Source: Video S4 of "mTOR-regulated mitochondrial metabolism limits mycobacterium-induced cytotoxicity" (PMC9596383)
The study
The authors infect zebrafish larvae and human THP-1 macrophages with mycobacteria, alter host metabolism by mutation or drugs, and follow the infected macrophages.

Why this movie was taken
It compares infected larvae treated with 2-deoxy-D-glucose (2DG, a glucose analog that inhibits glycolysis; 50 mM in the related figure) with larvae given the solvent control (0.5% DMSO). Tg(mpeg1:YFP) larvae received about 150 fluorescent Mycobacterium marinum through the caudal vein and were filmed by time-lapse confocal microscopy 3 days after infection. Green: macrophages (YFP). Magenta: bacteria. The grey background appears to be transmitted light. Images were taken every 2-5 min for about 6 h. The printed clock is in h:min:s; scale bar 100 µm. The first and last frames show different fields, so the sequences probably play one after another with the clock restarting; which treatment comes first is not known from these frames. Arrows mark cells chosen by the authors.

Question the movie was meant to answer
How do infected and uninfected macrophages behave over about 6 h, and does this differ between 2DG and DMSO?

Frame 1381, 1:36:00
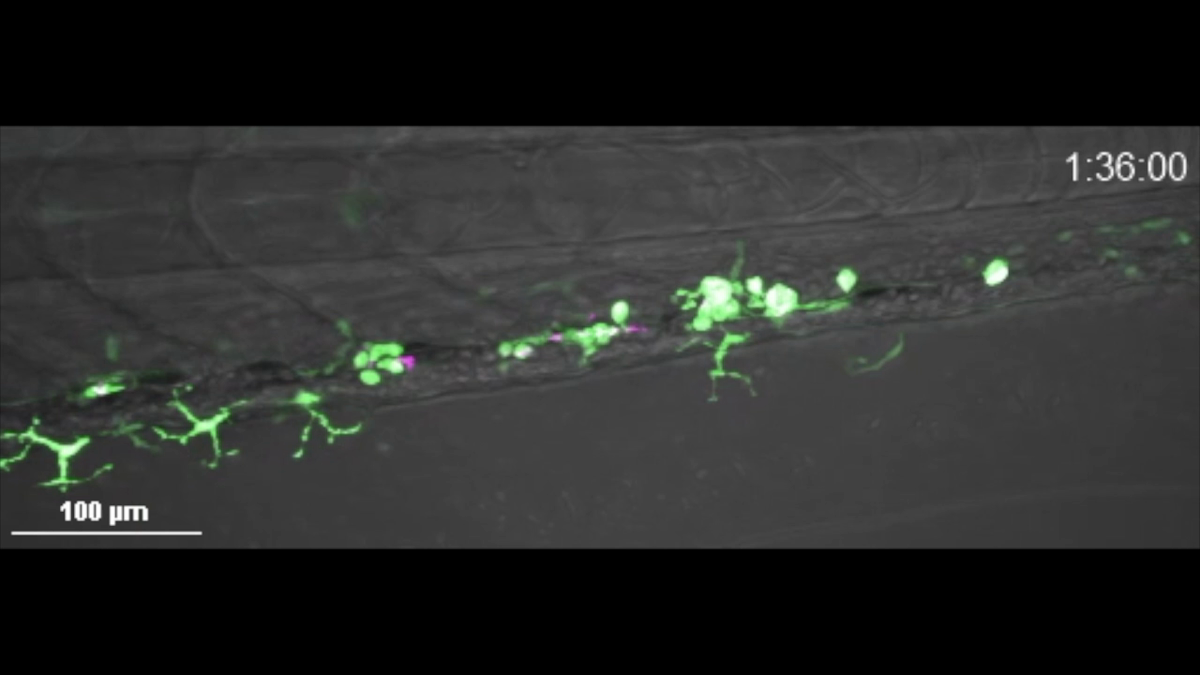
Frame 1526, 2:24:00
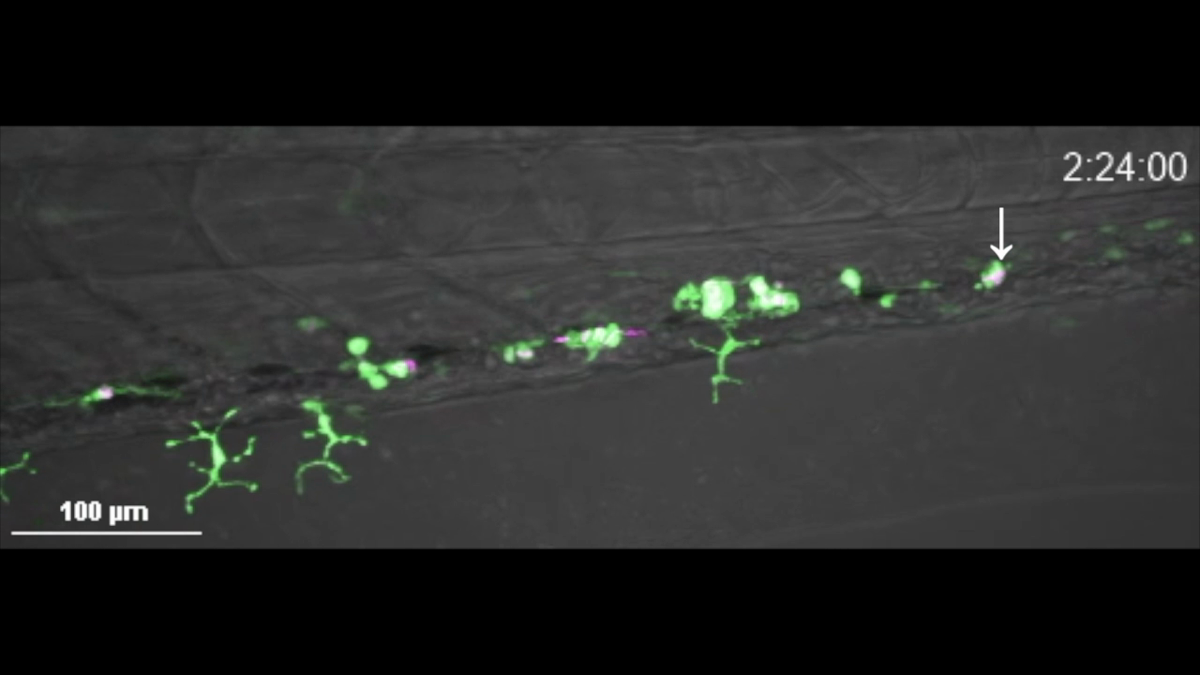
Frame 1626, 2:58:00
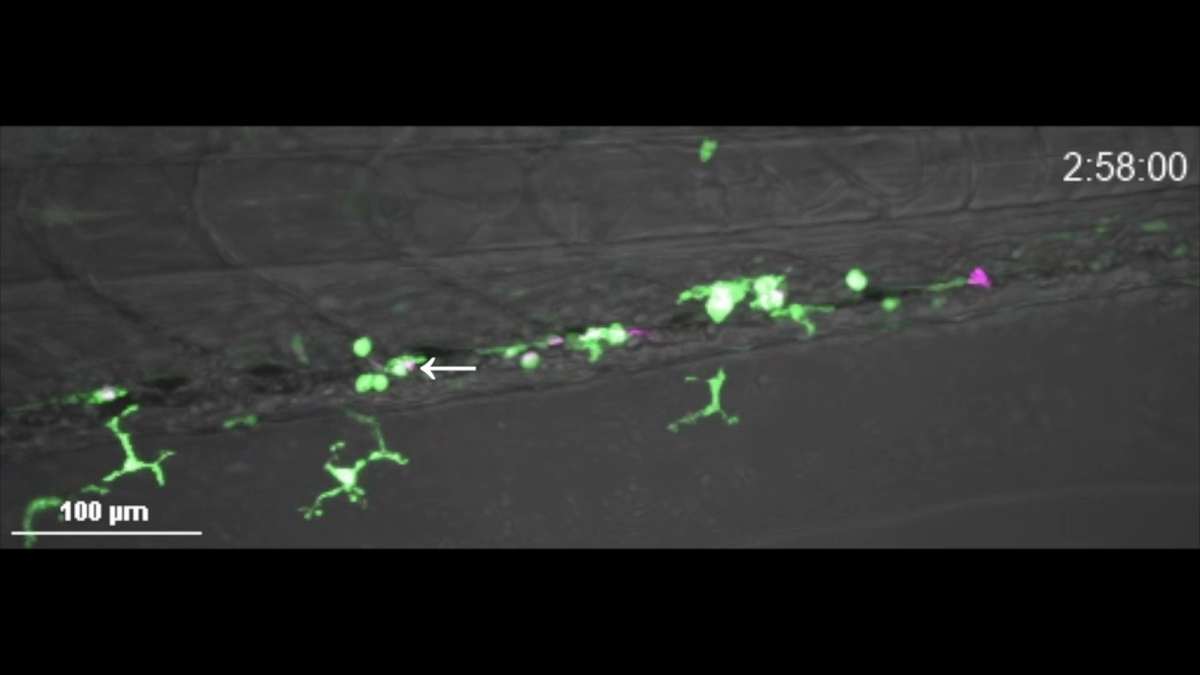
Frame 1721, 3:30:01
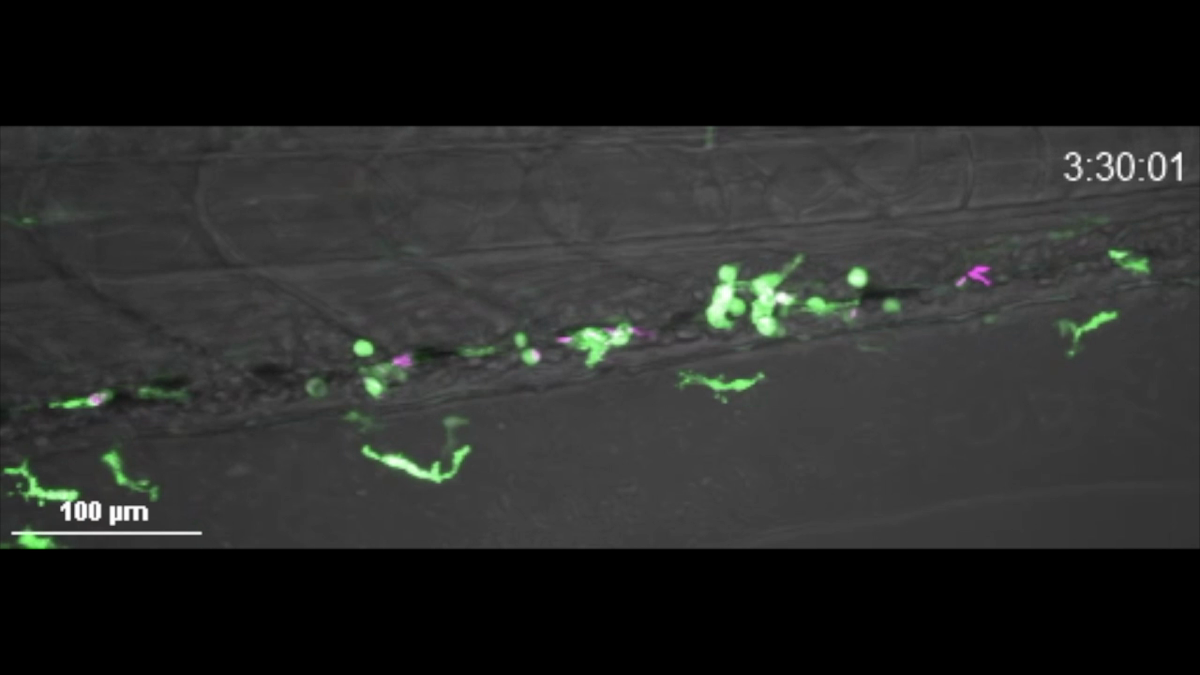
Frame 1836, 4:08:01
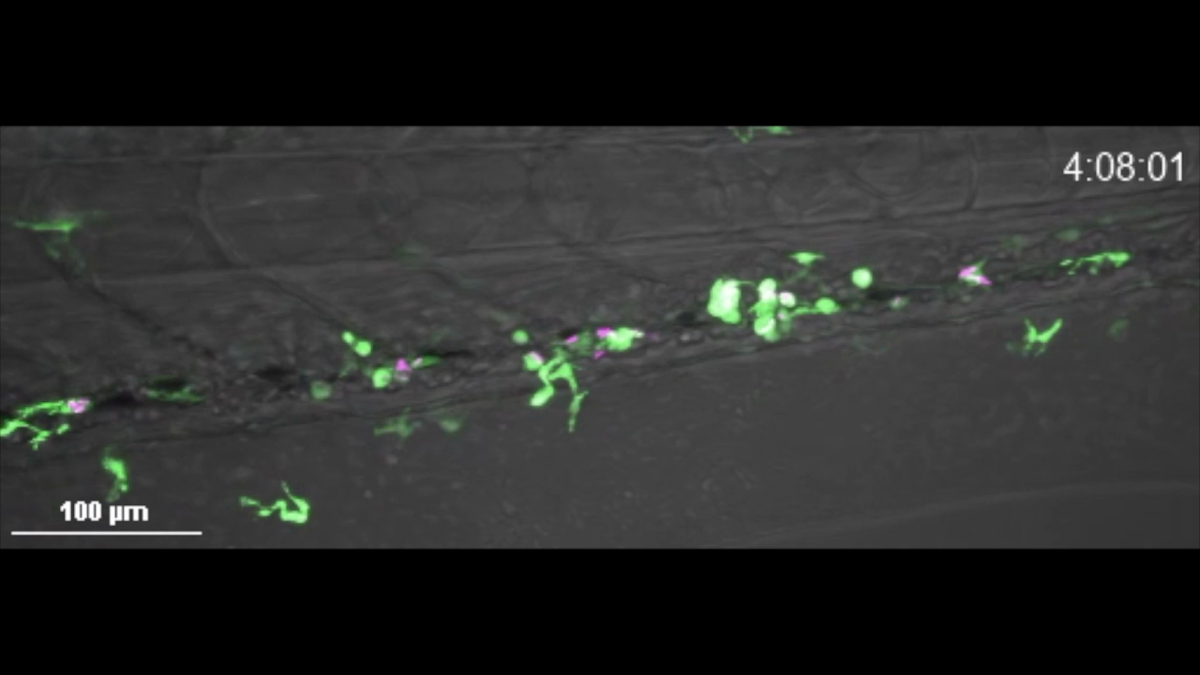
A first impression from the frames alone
Infected hosts appear to be lost one after another at a single site, about 1.5-2 h apart. Frames and notes: YFP disappears from bacteria in this group at about 0:56-0:58, 2:58-3:04 and 4:30-4:32, while rounded neighbours stay bright. A strand of bacteria remains among living cells after the first loss, and another curved strand is exposed at 4:32. Inference: survivors may take up or already share these bacteria and then fail in turn, giving a relay of death at one site. A drug effect acting alone would more simply give scattered or synchronous losses. The alternative is that several hosts were independently infected before filming and failed at different times.

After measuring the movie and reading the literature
Three infected macrophages die in turn at one spot
In one drug-treated zebrafish larva, three macrophages within about 20 micrometres of each other lost their fluorescence and exposed bacteria at about 1, 3 and 4.5 hours, but at least two carried bacteria from the start and nothing shows that one death caused the next.

What cannot be shown comes first. A relay of death needs bacteria passing from one host to the next, a host 3 followed without a break, and more clustering than chance. None of these could be established. My clustering count failed its positive control and is discarded.

What is seen: in the 2DG larva, three of three claimed losses occur in one small group on the vessel. The left cell disappears near 0:58 and uncovers a strand of bacteria; the arrowed cell breaks up at 3:00-3:05; the lower round cell fragments from about 4:15 and is gone at 4:32, uncovering a curved strand. Green area falls at each, while a bright round neighbour persists, so focus and bleaching do not explain it. The losses lie about 14-18 µm apart. A clump without YFP is already there at 0:00, so an earlier death may precede filming.

What speaks against a relay: two of three hosts already hold bacteria in the first frame, which fits independent infection. A cell covering the free clump at 0:26 came off again by 1:06 without being seen to die, so only one of two overlays before 3:00 preceded a loss. On the right of the field, bacteria freed at 2:26 are covered by green cells from about 4:03 with no second loss seen in sampled frames to about 5:43.

What speaks for one: YFP covers the clump completely by 2:49 and the host there breaks up about 10 min later. The lower cell's brightest red rises from 143 to 177 while a bacteria-free neighbour goes from 175 to 159, during contact with debris. But its median red barely differs, the difference is small just after the second loss, and two round cells abut and become one at 2:14-3:08, so early and late cells may differ.

Staggered deaths are expected without a relay: about 28% of infected cells die per 2DG field in 6 h (Figure 5F). The reader's contrast with scattered or synchronous losses therefore does not discriminate. One other comparable movie shows no tight group of three.

The paper counts these deaths and arrows two of the three. Chains of death after uptake of dead infected macrophages are published in culture (PMC5319838), and death with re-engulfment in zebrafish (PMC12893048). What is left as new is the timing at one site in one larva: a confirmed observation, an undecided mechanism and low interest.

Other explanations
Relay, with at least one real link (about 30%). For: the clump's free magenta falls from 219 px (2:01) to 0 px (2:49) as YFP covers it, and host 2 then breaks up at about 3:00. The lower cell's red 95th percentile goes from 143 (neighbour 175) at 1:15-1:32 to 177 (neighbour 159) at 3:35-3:55 while touching debris. Against: an earlier overlay of the same clump (236 px at 0:00, 72 px at 0:26, 234 px at 1:06) reversed with no loss of the covering round cell seen then, so 1 of 2 measured overlays before 3:00 preceded a loss. Host 2 was already infected. At 3:06-3:35 the lower cell exceeds its neighbour by only about 4-5 units, and its median red barely differs throughout the late period (144-149 against 139-150). Its identity breaks at 2:14-3:08. At the right-hand site, freed bacteria are covered by green cells from about 4:03 and YFP is still over or around them at about 5:43, with no second loss in sampled frames.
Artefact, focus or migration (about 5%): for, this is a projection. Against, bacteria stay in place, fragmentation is visible and neighbours stay.
Drug toxicity without infection: against, bacteria-free round neighbours survive for hours at the spot and 2DG depletes infected macrophages selectively in the paper.

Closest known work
Nearest: PMC5319838 (opened passages): M. tuberculosis in cultured human macrophages; 89% of cells that internalise a dead infected cell die, median 3.2 h (IQR 1.5-6), in chains. Same proposed relay; differs in species, culture and no glycolysis block.
PMC12893048 (opened passages): zebrafish, M. marinum; 8 of 55 infected macrophages die in 6 h and all 8 are engulfed; mTOR-deficient corpses more often go unengulfed and lyse. Same host and pathogen; differs in perturbation and, in what I read, no timing of repeated deaths at one site.
PMC4509513 (opened passages): recruited macrophages phagocytose infected apoptotic ones; unengulfed ones necrose.
PMC3019512 (abstract opening in search only): recruited macrophages take up remnants, become infected and die.
Left as new: only that three losses at one site under 2DG were timed and spaced in one larva.

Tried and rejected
Focus or drift as the cause (neighbours stable). Linking the first strand to the 4:32 strand: it passes into or under green cells at 1:15-1:30 and cannot be followed with confidence. Clustering count: failed its positive control, discarded. Overlay as a sign of uptake: not specific, since an earlier overlay reversed. Red gain in the lower cell: weaker on re-measurement and only in the upper percentile (a check against). Free magenta as a death score: DMSO also shows it from the start.

